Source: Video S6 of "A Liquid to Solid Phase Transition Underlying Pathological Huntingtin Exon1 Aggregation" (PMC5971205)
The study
The authors use fluorescence microscopy and electron tomography to study the structure and material properties of assemblies made by huntingtin exon1, the protein fragment deposited in Huntington's disease, in mammalian cells, in yeast and in the test tube.

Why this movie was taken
It is part of the test-tube work and contains no cells. The protein is 25QP-GFP: huntingtin exon1 with a 25-glutamine tract and its proline-rich region, fused to eGFP, made in E. coli and purified. It was mixed with dextran, a crowding agent, to form droplets (200 µM protein, 10% dextran, 150 mM NaCl, phosphate buffer, pH 7.4), then placed in a sealed, BSA-treated glass-bottomed dish at room temperature (21°C). Nothing is stated to be added during filming. Single greyscale panel: brighter means more GFP-tagged protein. TIRF microscope, illumination angled to improve signal-to-noise; one frame every 10 s; printed clock runs from 0.0 to 52.3 min. No scale bar. The coloured strip at the right edge is probably a video artefact.

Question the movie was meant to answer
Do the shape and fluorescence distribution of the droplets stay the same or change over about an hour, and if they change, how and where?

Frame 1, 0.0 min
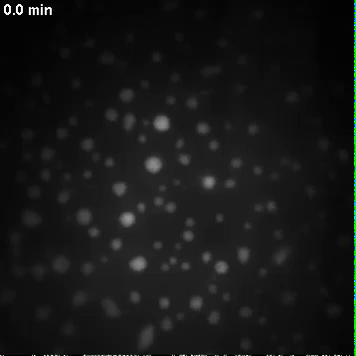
The huntingtin exon1 fragment has separated into two phases: protein-rich droplets, and a dilute solution that still holds some protein, although part of the faint haze between droplets may be out-of-focus light. No cell machinery is present, so any change must come from the protein, its tag, the dextran and the glass. Dextran takes up volume and favours protein-protein contacts. The glutamine tract and proline-rich region probably supply many weak, reversible contacts. GFP reports where the protein is but may not be neutral: in other work a red fluorescent tag was needed for 25-glutamine exon1 to form droplets under crowding, and sped its conversion to fibrils (PMC10825056). Such condensates often start liquid, fusing and exchanging molecules, and can later harden as β-sheet-rich fibrils. A 25-glutamine tract lies below the disease range, so conversion here would probably be helped by the high concentration and crowding.

At the start the droplets are mostly round with smooth outlines, as surface tension would produce, and each is filled fairly evenly with tagged protein. A few are oval or elongated, and a very faint curved streak lies beside one droplet, so some protein may already be fibrous. Uneven illumination dims those near the edges, so brightness cannot be compared across the field. Roundness suggests a liquid origin but does not prove fluidity now; the next hour tests whether this shape and even distribution persist.

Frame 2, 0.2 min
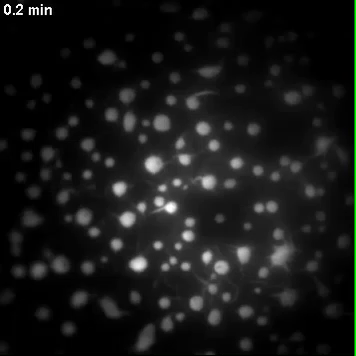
Some droplets already carry solid-looking, fibre-like protein, so the conversion from liquid seems to be under way rather than still to come. Thin, slightly curved filaments run out from several droplets, others taper to points, and one large irregular body bristles with spikes. Surface tension would pull such projections back into a liquid, so they probably consist of huntingtin fragment assembled into stiff fibrils, though GFP cannot show their internal structure.

Most of this probably did not grow in ten seconds. Typical protein-rich bodies rose about threefold above their surroundings while the darkest solution became darker still, as a change in focus or illumination angle would cause but growth would not, and one filament was already faintly present at the start. The rise was uneven, so some real change within this step cannot be excluded. Some elongated shapes are better explained by fibres than by merging. Most droplets remain round and in place, so conversion is uneven, as expected if fibril nucleation is a rare event in each droplet. One droplet has a small dim patch inside, worth following.

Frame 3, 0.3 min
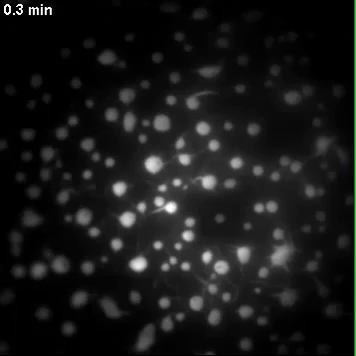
The huntingtin assemblies show no change here: the droplets keep their outlines and positions, and the filaments keep their length and curvature. This image is almost an exact repeat of the previous one, probably carried over by video compression, so it is weak evidence about growth, flow or fusion in these ten seconds.

The shapes themselves still bear on the material. Filaments stand out from their droplets, whereas surface tension should pull in liquid threads, so stiff or glass-anchored fibrils fit better. Closely paired droplets are separate; they may be too viscous or already set to fuse, but they may equally be pinned to the glass or not quite touching, so this does not settle whether the round droplets are still liquid. The dim patch inside one droplet appears as a short slit, probably a protein-poor region, but its persistence needs a fresh image to confirm.

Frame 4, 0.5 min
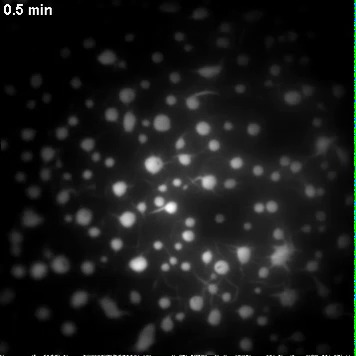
The huntingtin fibres are more widespread than they first seemed. Fine filaments now stand out around the spiky body, the tapered droplet beside it and several droplets nearby, some of them curving through the dilute solution between droplets. Faint traces of many were already present, and detail sharpened across the field at once, so sharper focus or video encoding explains this better than ten seconds of fibril growth. The droplets themselves keep their size, outline and position, and close pairs remain separate.

Inside the droplet with the slit, the protein-poor region now looks more oblique and better defined. One of the largest, brightest droplets also shows a small dark spot near its edge. These may be pockets of dilute, dextran-containing solution trapped in the dense phase, or gaps left as protein packs into fibrils; GFP cannot tell which. A pocket that truly turns or drifts would suggest the interior can still flow, but one step this small, with sharpness also changing, does not show that.

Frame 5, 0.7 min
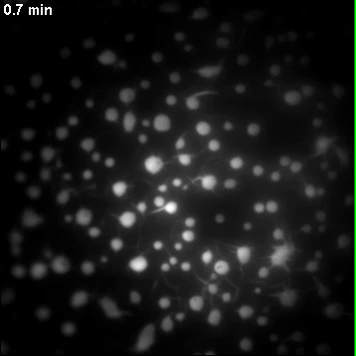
The huntingtin assemblies did not visibly change over these ten seconds. Round droplets keep their size and outline, and the filaments keep their length and curvature, including the long curved one rising from a droplet and those around the spiky body. No further fine fibres emerge, which fits the earlier view that their sudden clarity came from focus or encoding rather than rapid assembly. Any exchange of protein between droplets, dilute solution and fibrils must be balanced or too slow to see here, and a steady GFP signal cannot tell these apart.

The neighbouring round droplets still do not merge, and a dark gap remains between the clearest pair, so they may simply not touch; their separation says little about how fluid they are. The oblique slit persists inside its droplet without clear further turning, so this step adds no evidence that the interior flows.

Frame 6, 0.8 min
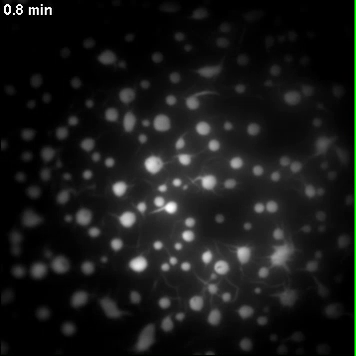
The huntingtin assemblies again show no clear change. Droplets keep their size and position, and established filaments keep their length and curvature. A few very faint threads between droplets are slightly easier to see, but a shift this small could come from focus or encoding, so I would not call it fibril growth.

The stable shapes show how fibres and droplets coexist. One droplet keeps a nearly round body despite its bright tapering tail, while another is flattened along the side where thin filaments run outward toward its neighbours. Surface tension alone would round off that flat side, so the dense protein is probably clinging to a fibre or has partly stiffened around it; contact with the glass could also hold it. GFP cannot show whether the fibres began inside these droplets or attached from outside. The slit and the edge spot also persist, without convincing movement to indicate a flowing interior.

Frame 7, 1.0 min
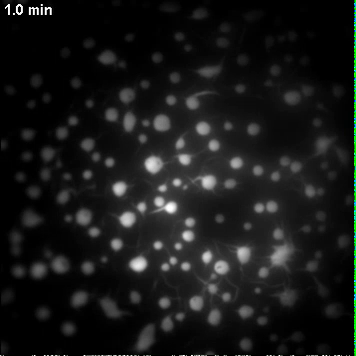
The huntingtin assemblies did not visibly change over these ten seconds. The filaments, including the long curved one and those around the spiky body, keep their length and curvature, and the slit and edge spot stay where they were inside their droplets. Any fibril growth, flow or fusion is still too slow to detect at this interval.

The droplet sizes are also steady: small droplets beside much larger ones show no shrinkage. In liquid emulsions, protein tends to leave small droplets and feed large ones, because a more curved surface loses molecules more readily. Fibrils could draw protein in a similar way, since converted protein is usually less soluble than the liquid phase. Neither transfer is evident here, but for droplets this size both would probably take far longer than ten seconds, so their absence does not show that the droplets have set. Round droplets next to spiky bodies are the place to watch for later loss of protein.

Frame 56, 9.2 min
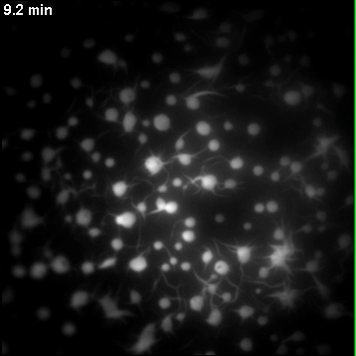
Over these eight minutes, the huntingtin fragment has clearly kept assembling into fibres. Filaments have lengthened and multiplied, linking neighbouring droplets, and short spikes now ring several that were smoother at 1.0 min. Several irregular bodies have become more angular or star-shaped, probably as growing fibrils take up dense-phase protein and deform what remains. The separate pair keeps its outlines but has dimmed by about 15%, while some filled droplets near fibres have not, so distant droplets may already be losing protein; uneven illumination could also contribute.

Some protein also arrives ready-made. At 4.7 min a rod-shaped body appears within ten seconds beside a small faint droplet, which is drawn into it by 5.3 min, leaving a bright spindle. At 5.5 min a large droplet gains a bright knob just as abruptly. Local signal jumps both times with no neighbour losing any, so these bodies probably settled onto the layer from solution above.

Other droplets are still fluid. The round droplet beside the bright tailed one kept its shape until about 8.8 min, then within ten seconds was drawn to a point against its neighbour, at the base of the tail, with no such jump in their combined signal. It probably touched the fibre or neighbour and wet that surface, though the two have not rounded into one. The internal slit persists.

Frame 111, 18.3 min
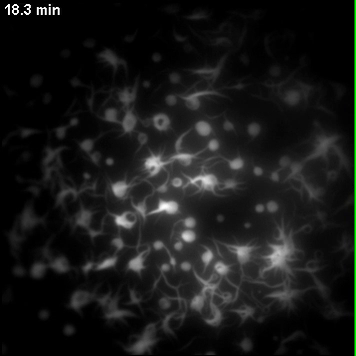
The huntingtin fragment is now moving out of many droplets and into fibres, and some droplets are hollowing as they convert. At the margins, several round droplets have given way to branching fibres or star-shaped bodies. Protein-poor cavities have opened in droplets that were filled at 9.2 min: one large round droplet has been a ring since about 13 min, and the knobbed droplet keeps a thick fibre-bearing side but only a thin wall around its cavity. Growing fibrils probably draw in dense-phase protein faster than the droplet can contract, perhaps because its rim has stiffened, so dilute solution fills the gap. Uneven focus or bleaching would not carve such local cavities. The signal gained over fibres roughly matches what droplets have lost.

The tailed droplet and its drawn-out neighbour have joined into one tapered body, so some material could still flow, yet fibres keep it from rounding up. The isolated pair is still round and filled but has lost about 20 to 30% of its signal since 9.2 min, and the smaller member has shrunk; two small lone droplets have lost about half. Filled droplets beside fibres lost only about 10% or less, so bleaching alone does not fit. Droplets without visible fibres are probably dissolving as fibres elsewhere draw down the dissolved protein.

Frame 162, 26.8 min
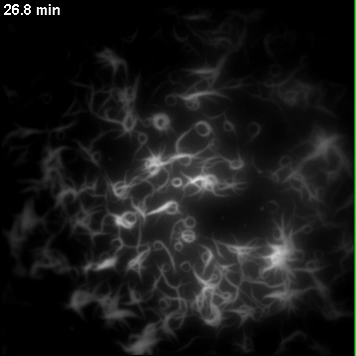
The liquid reservoir of huntingtin fragment has almost gone, leaving mostly fibres. Nearly every droplet still filled at 18.3 min has emptied, while the fibre network keeps its layout and brightens: places now occupied by fibres away from the old droplets gained about 20%. Across the field the displayed signal gained there about equals the signal the droplets lost, so protein has mostly been redistributed rather than bleached. Growing fibrils probably lower the dissolved protein below the level that sustains droplets, so liquid dissolves and feeds them at a distance; in another amyloid-forming condensate, fibrils are likewise thought to recruit monomer from solution and dissolving droplets (PMC10533390).

Many droplets leave hoops of about their former size, including the head of the tailed body, and one keeps bars across its middle. Fibrils probably bent along the droplet surface and stayed as shells, although protein left on the glass could also form faint rings.

The isolated pair emptied in two ways. The smaller droplet shrank steadily to a speck, as a dissolving liquid would; the larger paled at nearly constant width and left a faint ring, as if its rim was already held by fibrils or the glass. Two small lone droplets shrank and have all but vanished. This emptying was essentially complete by about 26 min.

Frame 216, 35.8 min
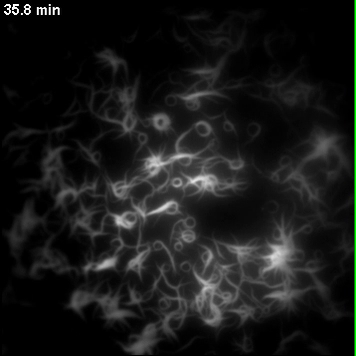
The huntingtin fragment has almost stopped rearranging. Over nine minutes the fibres keep their branching, length and curvature, and the star-shaped bodies gain no clear new spikes, whereas earlier intervals of similar length transformed the field. Fibre signal still rises, but by only about 4%, against about 20% in the interval before, so a little protein is probably still being added. With the droplets gone, growth has probably used up most of the available soluble protein, leaving a low concentration at which fibrils gain and lose molecules at similar rates. Exchange without net growth would not show here.

The last visible change is small: the few specks left in the cleared areas, including the one beside the isolated pair's ring, have faded almost completely. They were probably droplet remnants finishing dissolution, so the emptying had a short tail after 26.3 min, although bleaching or drift out of focus could also hide such faint objects.

The hoops and the barred ring neither collapse nor dissolve, and the pair's ring dims slightly along with the solution around it but keeps its width. Leftover liquid should have rounded up or shrunk, so this favours solid fibril shells or protein stuck to the glass.

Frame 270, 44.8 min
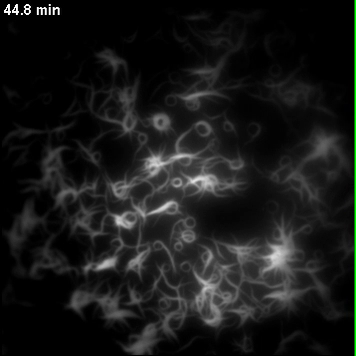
The huntingtin fragment has settled into a fibre network that no longer visibly rearranges. Over nine minutes the filaments keep their length, branching and curvature, the star-shaped bodies keep their spikes, and no droplets return. That fits soluble protein held too low to rebuild the liquid phase, with the fibres as its stable sink. The hoops, the barred ring and the pair's faint ring also persist, strengthening the case for solid shells or glass-bound protein over leftover liquid. The faint loops beside the largest star keep their form, so they are not new growth.

Fibre brightness is also nearly unchanged, rising by about 2%, so net growth has come close to a halt. Unless the display was rescaled, the absence of any fall also means that bleaching is slow, which supports reading the earlier droplet loss and fibre brightening as real transfer of protein. Stable shape and signal still do not show whether the fibres are amyloid or irreversible; that would need structural imaging, dilution or photobleaching recovery.

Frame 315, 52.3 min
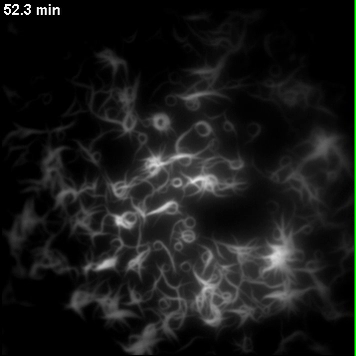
The huntingtin fragment made no clear further rearrangement in these last seven and a half minutes. Fibres keep their length, curvature and brightness, the stars keep their spikes, the hoops and barred ring stay open, and no droplets re-form. The isolated pair's ring looks slightly fainter, but the solution around it dims in about the same proportion, so slow bleaching or a small illumination change explains this as easily as protein loss.

Across the hour, then, droplet shape and GFP distribution did not persist. Fibres already present at the start spread from and between droplets, some droplets hollowed, others shrank away, and nearly all the remaining dense liquid was gone by about 26 min, followed by a plateau of roughly 25 min. Fibres brightened about as much as droplets faded. The simplest reading is that the liquid phase was metastable and fed a less soluble fibrous one, with depletion of soluble protein ending visible growth. No cell factors were needed, even with 25 glutamines, although crowding, high concentration and perhaps the fluorescent tag probably helped.

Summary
The huntingtin fragment begins as protein-rich droplets in a crowded dilute solution and ends as a fibre network, with no cell factors present. Fibres already exist when filming starts; their sudden clarity by 0.5 min is mostly a focus or illumination change. From 1 to 9 min filaments lengthen and multiply while many droplets stay round. Two bodies, one already rod-shaped, appear abruptly near 5 min, probably settling from solution above, and near 9 min one droplet wets its fibre-bearing neighbour within about ten seconds, so some protein is still fluid. By 18 min droplets at the margins have become branching or star-shaped, others have hollowed, and isolated ones are dimming. Droplets typically lose half their core signal between 16 and 20 min, and nearly all liquid is gone by 26 min. Fibres brighten about as much as droplets fade, then the filaments, stars and hoops barely change to 52.3 min. Fibres are probably the less soluble state: they draw protein from droplets directly and through the dilute solution, until too little soluble protein remains for visible growth.

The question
Neither droplet shape nor fluorescence distribution stays the same. Round, evenly filled droplets (0.5 and 1.0 min) become spiked, drawn-out or hollow (9.2 and 18.3 min), then give way to fibres and empty rings (26.8 min), which persist to 52.3 min. Change is most obvious at fibre-bearing droplets and the spaces between them. Droplets without visible fibres also lose protein, more gradually; the isolated pair reaches half its signal at about 22 min, against about 18.5 min for the typical droplet. The movie answers this clearly, because local cavities and new filaments cannot come from bleaching or defocus. It does not show when the first fibres formed, whether they are amyloid, or whether they nucleated inside droplets, at droplet surfaces or on the glass.

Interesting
1. Hoops keep roughly the size of the former droplets, and some droplets pale at constant width before a ring remains. Fibrils may form or bend along the droplet surface, as in another condensate whose interface promotes fibrils (PMC10533390), or protein may stick to the glass at its rim. I favour fibril shells with moderate confidence. Confocal z-stacks, electron tomography and different glass coatings would separate these.

2. Of the isolated pair, with no visible fibres, the smaller droplet shrank to a speck while the larger hollowed to a ring, and both were already dimming by 18.3 min. Fibres may dissolve distant droplets by lowering soluble protein. I am fairly confident, since the signal gained by fibres balances the droplets' loss, though unseen fibrils or loss to the glass remain possible. One could add preformed fibrils at one side, map dissolution time against distance, and measure dilute-phase protein.

3. One droplet deformed abruptly against its neighbour near 9 min (the step in the kymograph) with no jump in combined signal, yet the joined body never rounded. Liquid may wet a stiff fibre scaffold; I am moderately confident. Faster imaging, with photobleaching recovery in body and tail, would test whether the two differ in fluidity.

